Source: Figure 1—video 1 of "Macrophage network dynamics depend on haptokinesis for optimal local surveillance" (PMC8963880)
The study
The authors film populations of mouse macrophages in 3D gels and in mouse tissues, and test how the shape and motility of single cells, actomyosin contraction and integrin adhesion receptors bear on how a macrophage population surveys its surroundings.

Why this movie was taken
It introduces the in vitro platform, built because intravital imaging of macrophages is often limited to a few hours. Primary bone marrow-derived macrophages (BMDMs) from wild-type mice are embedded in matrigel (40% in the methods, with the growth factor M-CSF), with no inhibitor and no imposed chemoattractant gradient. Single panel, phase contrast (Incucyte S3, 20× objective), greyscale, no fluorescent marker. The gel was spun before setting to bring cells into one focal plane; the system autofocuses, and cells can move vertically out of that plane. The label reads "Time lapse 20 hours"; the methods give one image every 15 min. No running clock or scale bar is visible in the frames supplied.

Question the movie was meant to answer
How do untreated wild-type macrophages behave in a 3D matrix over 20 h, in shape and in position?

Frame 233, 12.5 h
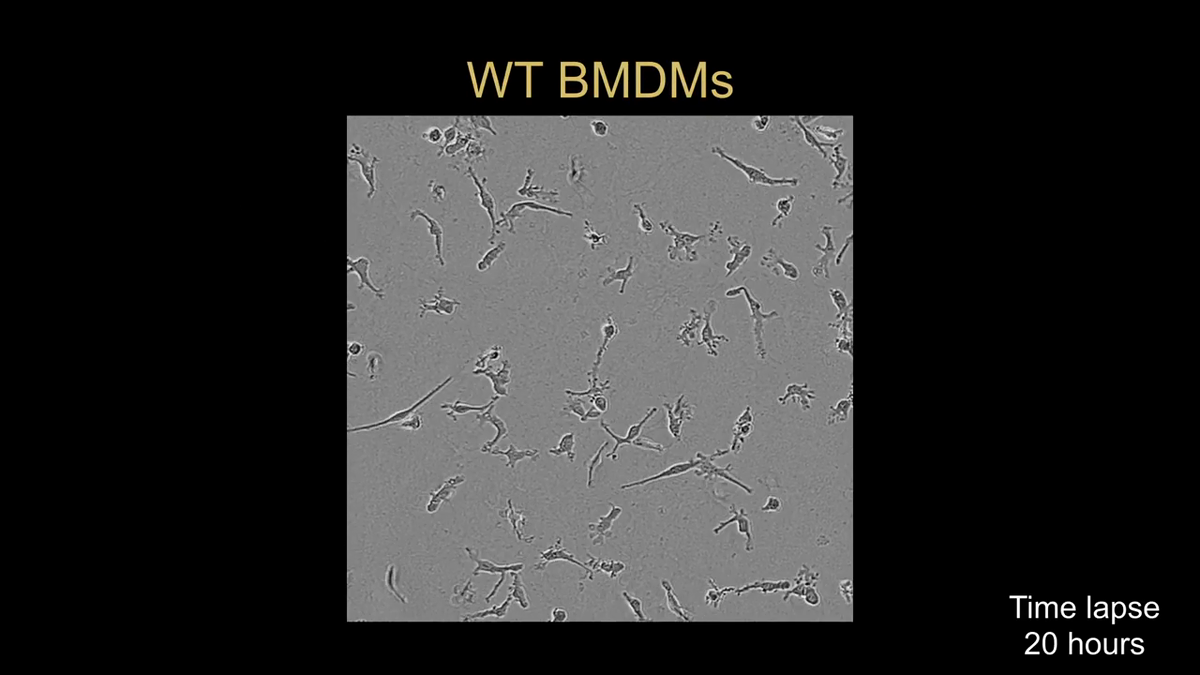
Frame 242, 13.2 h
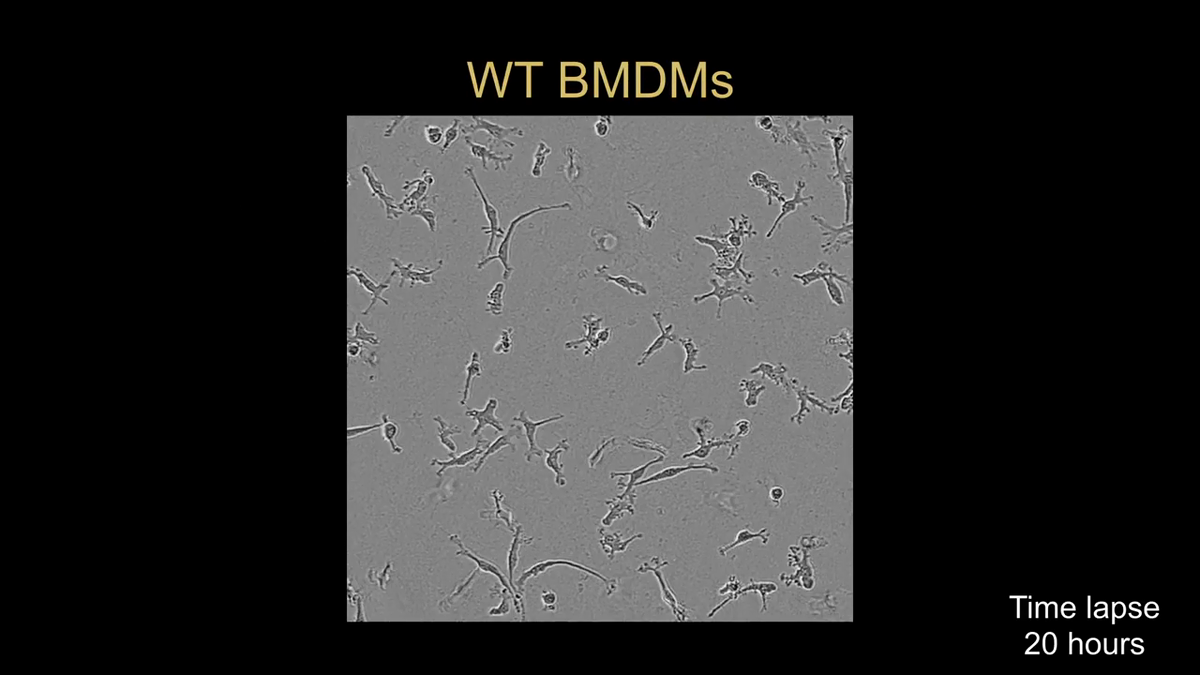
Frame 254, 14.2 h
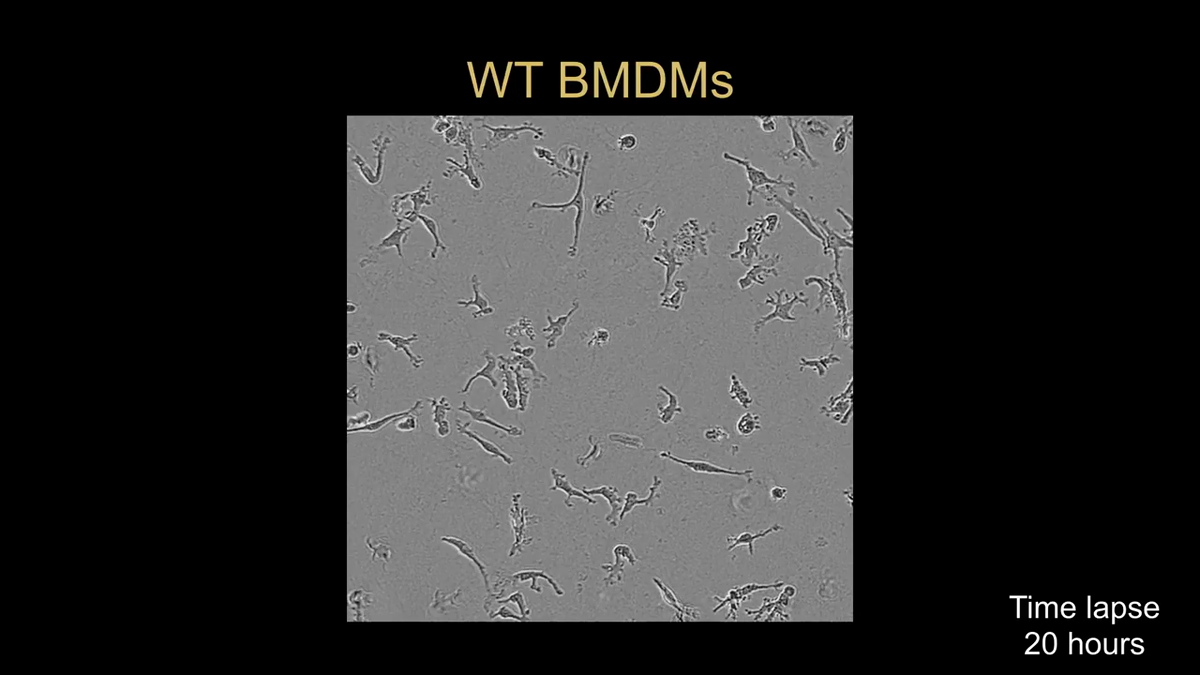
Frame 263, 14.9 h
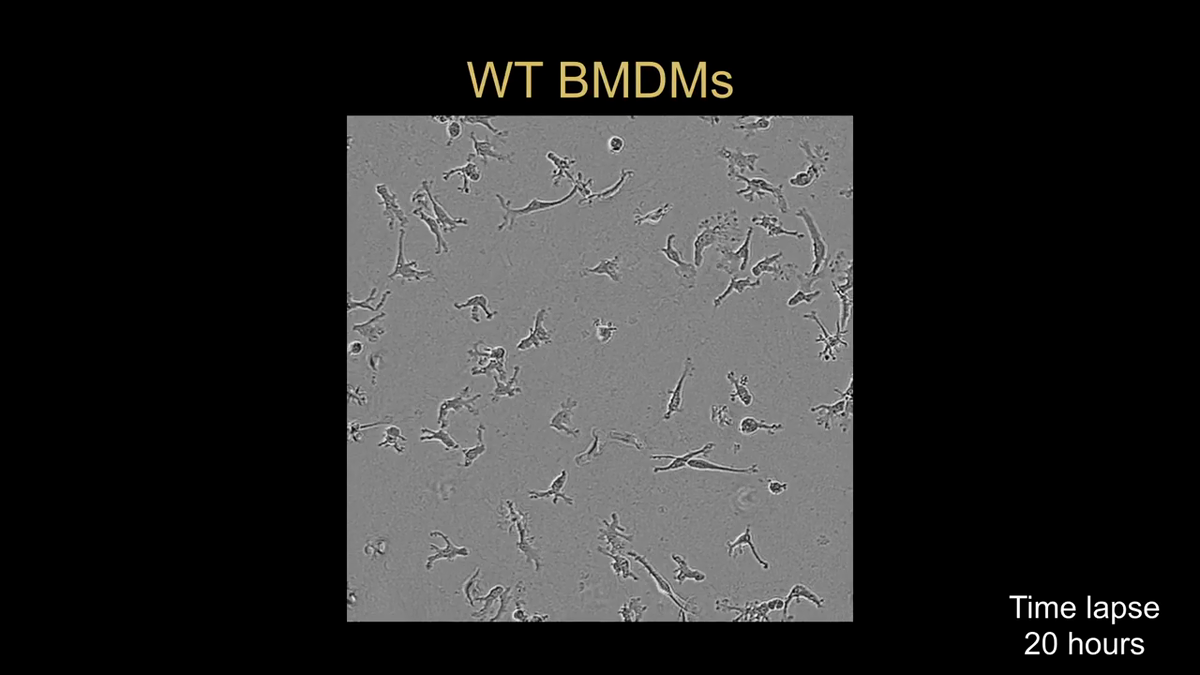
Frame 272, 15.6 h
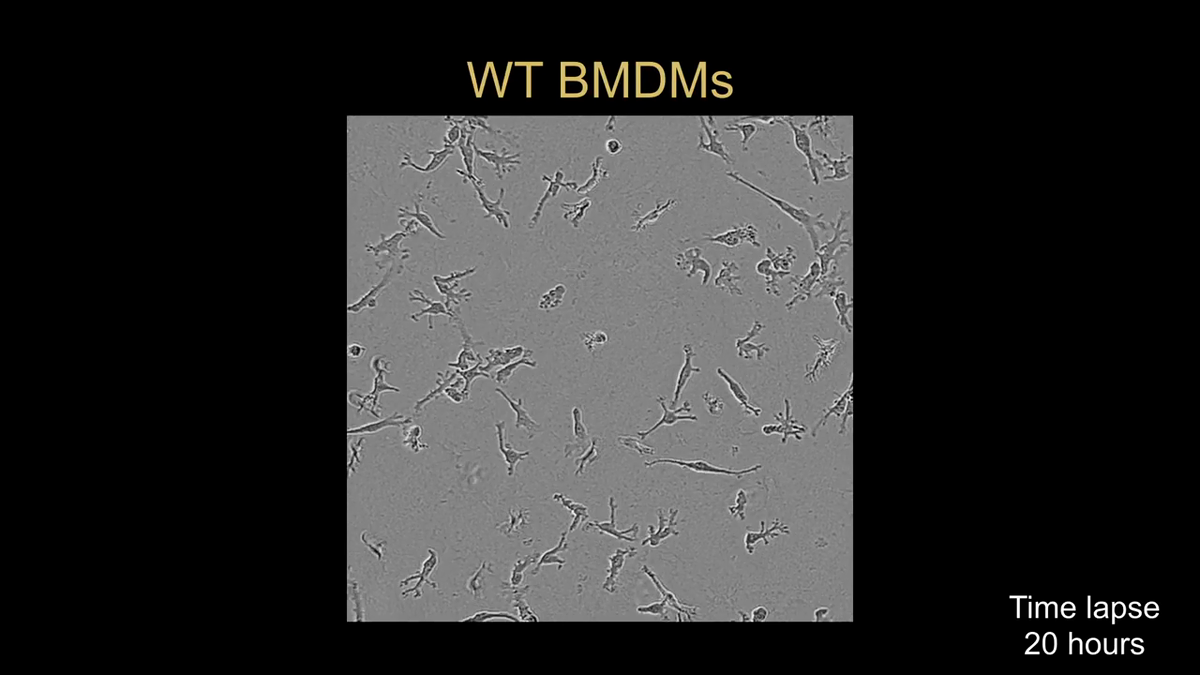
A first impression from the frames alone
A fixed small round body may have been taken up and carried off, rather than having grown its own arm. Frames: a small round spiky body stays at one spot from the start, with elongated macrophages over or against it at several times, including about 12.0 and 13.1 h. At 13.7-14.3 h a visibly larger, granular round cell occupies the spot. It grows one thick arm at 14.7-14.9 h and moves away by 15.6 h with a small knob at its rear. I see no small body left behind. Earlier notes read this as one cell breaking symmetry. Inference: the last visitor may have wrapped or engulfed the body, rounded around it and left with it. Alternatives are a resting cell that enlarged and spread, possibly near mitosis, or a body pushed out of focus. Macrophages are known to engulf dying cells, but uptake is not shown here.

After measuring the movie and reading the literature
A wandering macrophage apparently swallows a long-ignored still body
In one event, a motionless round body, perhaps a dead macrophage, stayed in the gel for about 13 hours while other macrophages touched it and withdrew, until a newcomer appears to have wrapped around it between two images, rounded up, and left with nothing remaining behind.

What cannot be tested comes first: without a label, a second colour or depth, uptake cannot be proved in this movie. A control also limits the claim. A round cell of the same size elsewhere in the field stayed put for about 8 h, grew one arm and crawled off with no meal. Shape alone is therefore not enough.

Macrophages clear dead cells, and the source paper studies this by adding dye-labelled dying neutrophils. No such cells were added here. The question was whether a small round object that later "grew an arm" was one waking cell or a body swallowed by a visitor.

For this one event the images favour swallowing. The body lies at one place to 13.25 h. In 14 of 14 images where it was measured alone its area is 307 +/- 4.4 px and its centre moves about 1 px. Neighbours press against it in about 7 episodes and withdraw. Then another macrophage comes from lower left and slides an arm under the intact body. One image later that macrophage is not seen separately, the core sits inside a dark band, an arm projects at the same side, and the area has risen to 723 and then 580 px. The two other nearby cells are accounted for. The round, granular cell extends one arm and leaves, and contrast at the place falls from 23.4 to 4.6, which is background.

The waking control cell differs: its spikes came and went for hours, and no visitor vanished. In the labelled movie, one macrophage rounds up over red corpses, the red fades, and it stretches out one arm with a round rear, the same sequence of shapes.

I put uptake at about 80% and a waking cell at about 12%. That the body was dead, was a macrophage and was digested is inference. The first reader was right to doubt the "symmetry-breaking" reading, and the likely eater was a newcomer, not the cells that lay over the body earlier.

Efferocytosis here is the paper's own subject; aborted attempts and unequal appetite are known in fish and flies. What is left is the delay. One labelled corpse in Figure 7-video 2 was likewise touched for hours by one neighbour and later removed by another macrophage. Two selected bodies make a lead, not a rate, and the cause is untested. The practical caution: in label-free tracks, a rounded cell that "breaks symmetry" may be finishing a meal, or may simply be waking.

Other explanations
1) A resting cell enlarged, spread and walked off: about 12%. For: 1 of the 2 other round cells followed, (797,181), did this; the other, (600,330), kept changing its arms and was never still in the same way. Against: here the change coincides with the visitor's disappearance and a band around the core; earlier area variation was 1.4%.
2) The visitor left the focal plane while the body was pushed or spread: about 5%. For: cells do defocus in this movie. Against: the nearby defocused cell was already present beside the visitor; the body is not seen again to 311.
3) Live cell-in-cell entry or fusion: about 3%; phase contrast cannot exclude it.
4) Preparation for mitosis: under 1%; no second daughter is seen.
5) Editing or display artefact: unlikely; neighbours and gel marks are continuous.

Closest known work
Nearest: PMC8963880 (source, opened): same cells and gel, efferocytosis of added labelled neutrophils. Left as new: one unlabelled, non-added body in the untreated movie, with a long delay.
PMC9674339 (opened): zebrafish microglia; almost 60% of phagocytic cups close and 40% abort. Same: failed contact before success. Differs: single attempts in vivo, no many-hour delay on one corpse in the passages read.
PMC7612538 (opened): fly macrophages differ in corpse burden, and loaded ones engulf debris poorly even in contact. Same: unequal appetite. Differs: burden was measured; here it is unknown.
PMC7262594 (opened): two engulfment modes in fly macrophages; no long-ignored corpse in the passages read.
PMC13117700 and PMC6396166: search openings only, not opened.

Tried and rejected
Area segmentation failed when the panel border was filled; redone on the cropped field. Annulus contact counting rejected: random sites score 32-38%. Template matching too weak when cells overlap. Close crops of Figure 7-video 2 in a check missed the cell; redone in checks. Other fixed spots were mostly gel marks or living round cells; no second clean uptake was found in the main movie. A dark rod below the body gives way at 12.0-12.75 h, after a macrophage reached over it, to a faint mark; uptake is possible, not shown.

